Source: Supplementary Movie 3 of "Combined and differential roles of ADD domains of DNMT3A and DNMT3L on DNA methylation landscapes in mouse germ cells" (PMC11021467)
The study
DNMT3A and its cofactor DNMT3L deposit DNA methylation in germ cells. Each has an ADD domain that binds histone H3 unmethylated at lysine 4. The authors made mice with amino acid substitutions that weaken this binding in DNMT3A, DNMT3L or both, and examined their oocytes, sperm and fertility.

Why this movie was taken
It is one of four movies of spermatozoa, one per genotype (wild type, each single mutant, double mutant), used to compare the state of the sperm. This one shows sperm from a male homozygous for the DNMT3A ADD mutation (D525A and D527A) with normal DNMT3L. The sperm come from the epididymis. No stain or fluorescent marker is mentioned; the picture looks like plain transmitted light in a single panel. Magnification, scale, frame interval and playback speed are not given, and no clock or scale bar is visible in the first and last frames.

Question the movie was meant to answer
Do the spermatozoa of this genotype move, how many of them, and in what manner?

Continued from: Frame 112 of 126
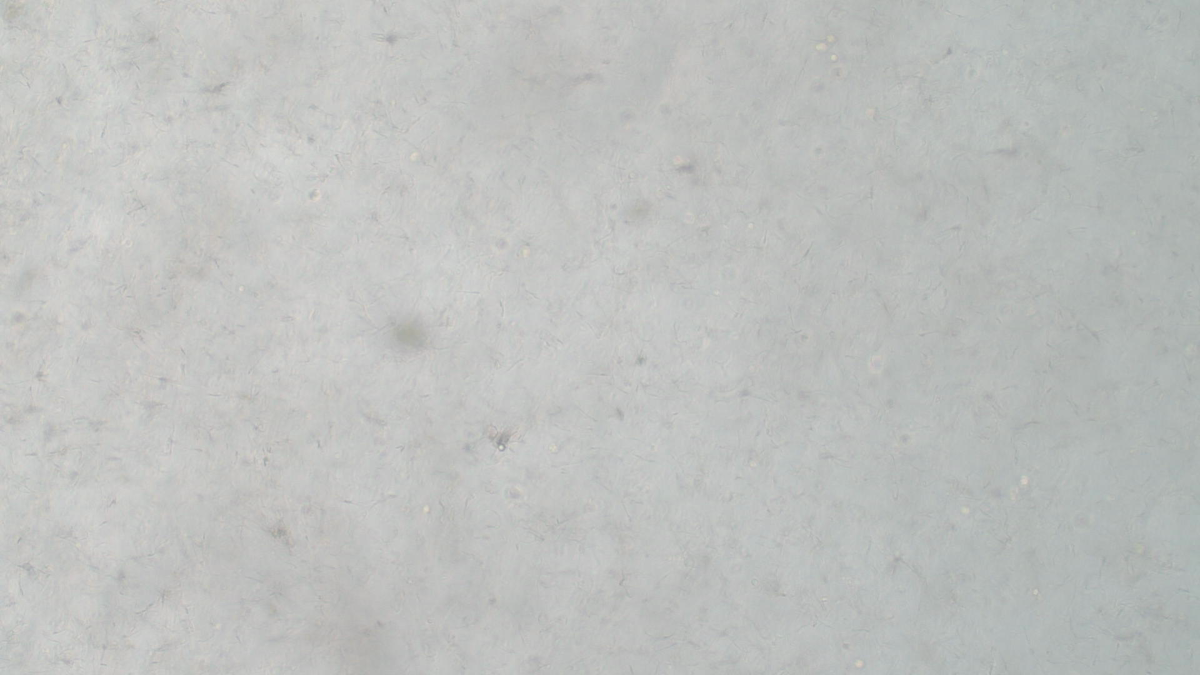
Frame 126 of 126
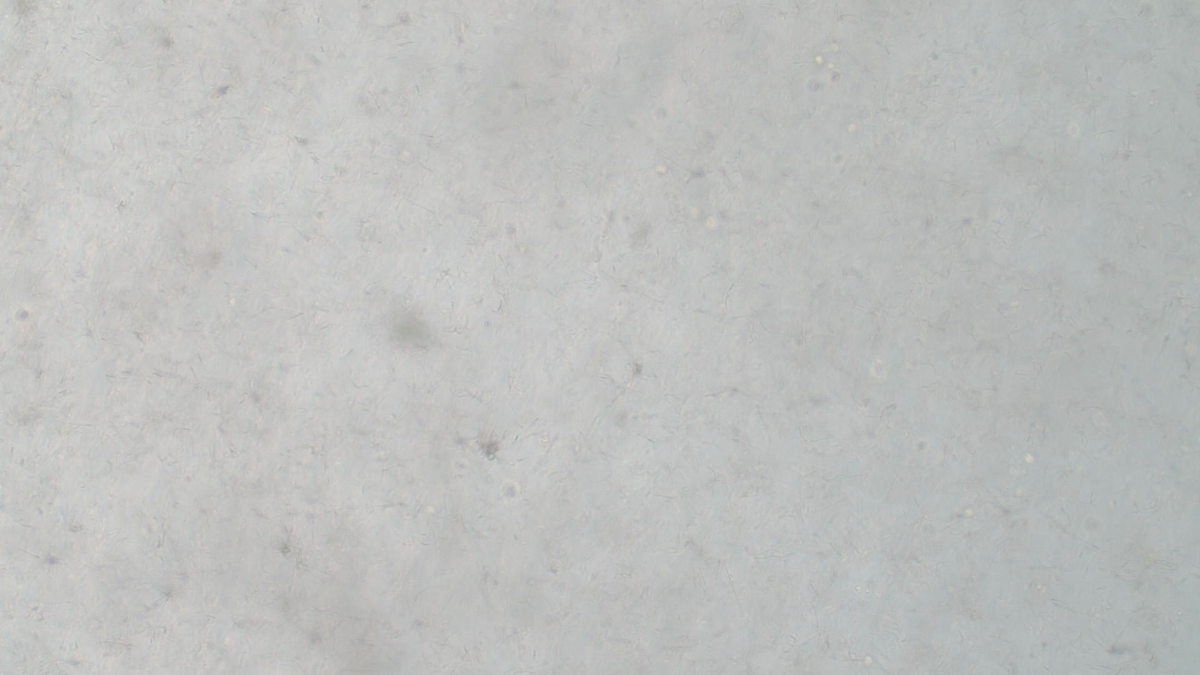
The free sperm are still beating at the last frame: thin profiles rearrange throughout the fluid, while the large blurred body and most round specks shift only slightly. Many axonemes have therefore stayed powered for the whole recording.

Attached sperm remain active too. In the clump toward the lower left, filaments spread and then gather into a compact form as its body drifts evenly down and right. The dark clump below and to the right of the large blurred body instead edges down and left, then nearly stops while its outline still changes. This mismatch between reshaping and travel again suggests that drift carries the clumps and opposing flagella largely cancel. Fine filaments now show in the fringe of the large blurred body, so it may itself be a mass of sperm lying out of focus; cells at another depth could give the same look.

The movie shows that a male with weakened DNMT3A ADD binding and normal DNMT3L can make many motile sperm. Progressive swimming and the motile fraction remain unresolved, wild type is needed for comparison, and beating cannot report DNA methylation or fertilising ability.

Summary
Epididymal sperm carry a dormant swimming machine, a flagellum bent by ATP-driven dyneins; in other work, bicarbonate activates it by raising cAMP (PMC10335746). DNMT3A acts much earlier, methylating the genome in fetal prospermatogonia, so motility tests the finished cell and only indirectly the enzyme.

At frame 1, the mutant male's sperm are already abundant, mostly as single cells. By frame 10 the thin profiles have rearranged throughout the fluid faster than slowly moving bodies drift, and this continues at the same rate to frame 126. Many axonemes therefore stay powered throughout the recording, whose real duration is unknown. At least one sperm looks immotile, a stiff profile that keeps its form through frames 1 to 33.

Other sperm are probably attached in clumps, several of them present from frame 1. Filaments on the left-hand clump repeatedly fan and gather, while its body slides down at a nearly constant pace from the start, about one body width every 25 to 30 frames, and also rightward after frame 44. Well right of centre, two knots come to look like one rayed group by frames 48 to 56, then draw out lengthwise. Travel does not track reshaping, so drift probably carries the clumps while opposing flagella largely cancel.

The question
Yes, sperm of this genotype move, and many appear active, but no percentage can be given because faint cells cannot be followed for more than a few frames. Two manners are suggested: rapid movement of free cells, and probable beating in place by attached cells. Progressive swimming, circling and waveform are unresolved.

The companion movies give a rough comparison. After ten frames the fine pattern keeps a correlation of about 0.18 with its start here, 0.24 in wild type and 0.34 in the DNMT3L mutant, but 0.88 in the double mutant, whose sperm mostly lie still. By this measure the DNMT3A mutation alone does not visibly quiet the sperm, whereas the double-mutant sample is nearly motionless. Density and focus differ between movies and there is one per genotype, so this does not establish normal motility. In an earlier study, males homozygous for the same two substitutions were fertile with normal litter sizes (PMC10393158), which fits.

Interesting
First, the sperm seem to stir their surroundings. Round specks wander about 7 pixels, roughly their own width, in 12 frames; close neighbours move alike and distant ones do not. Specks wander less, 4.5 pixels, in the wild-type and DNMT3L-mutant movies, and dark and bright spots barely move (0.6 pixels) in the still double-mutant sample. Local stirring by beating is likely, though chamber flow or settling could differ. Adding beads and then stopping the sperm with a dynein or metabolic inhibitor would test it.

Second, sperm seem to attach in starlike clumps with active flagella. This could mean head-to-head agglutination or sticking to debris. Filament-bearing clumps also occur in the DNMT3L-mutant movie, so they are not special to this genotype, and handling could cause them. I am fairly confident of attachment, but not of its cause. Blinded clump counts across all genotypes, with head and viability stains, would test it.

Third, the blurred body below and right of the large one at frame 1 becomes a sharp, filament-bearing clump by frames 98–126, and the large one shows filaments in its fringe near the end. Blurred bodies may therefore include sperm aggregates, so a single plane undercounts them. Confidence is moderate; a focal series would settle it. The round specks themselves could be cytoplasmic droplets, immature germ cells, epithelial cells or oil. Round bodies appear in the wild-type movie too, so they are not evidence of a germ-cell defect; DNA and acrosome staining would distinguish them.

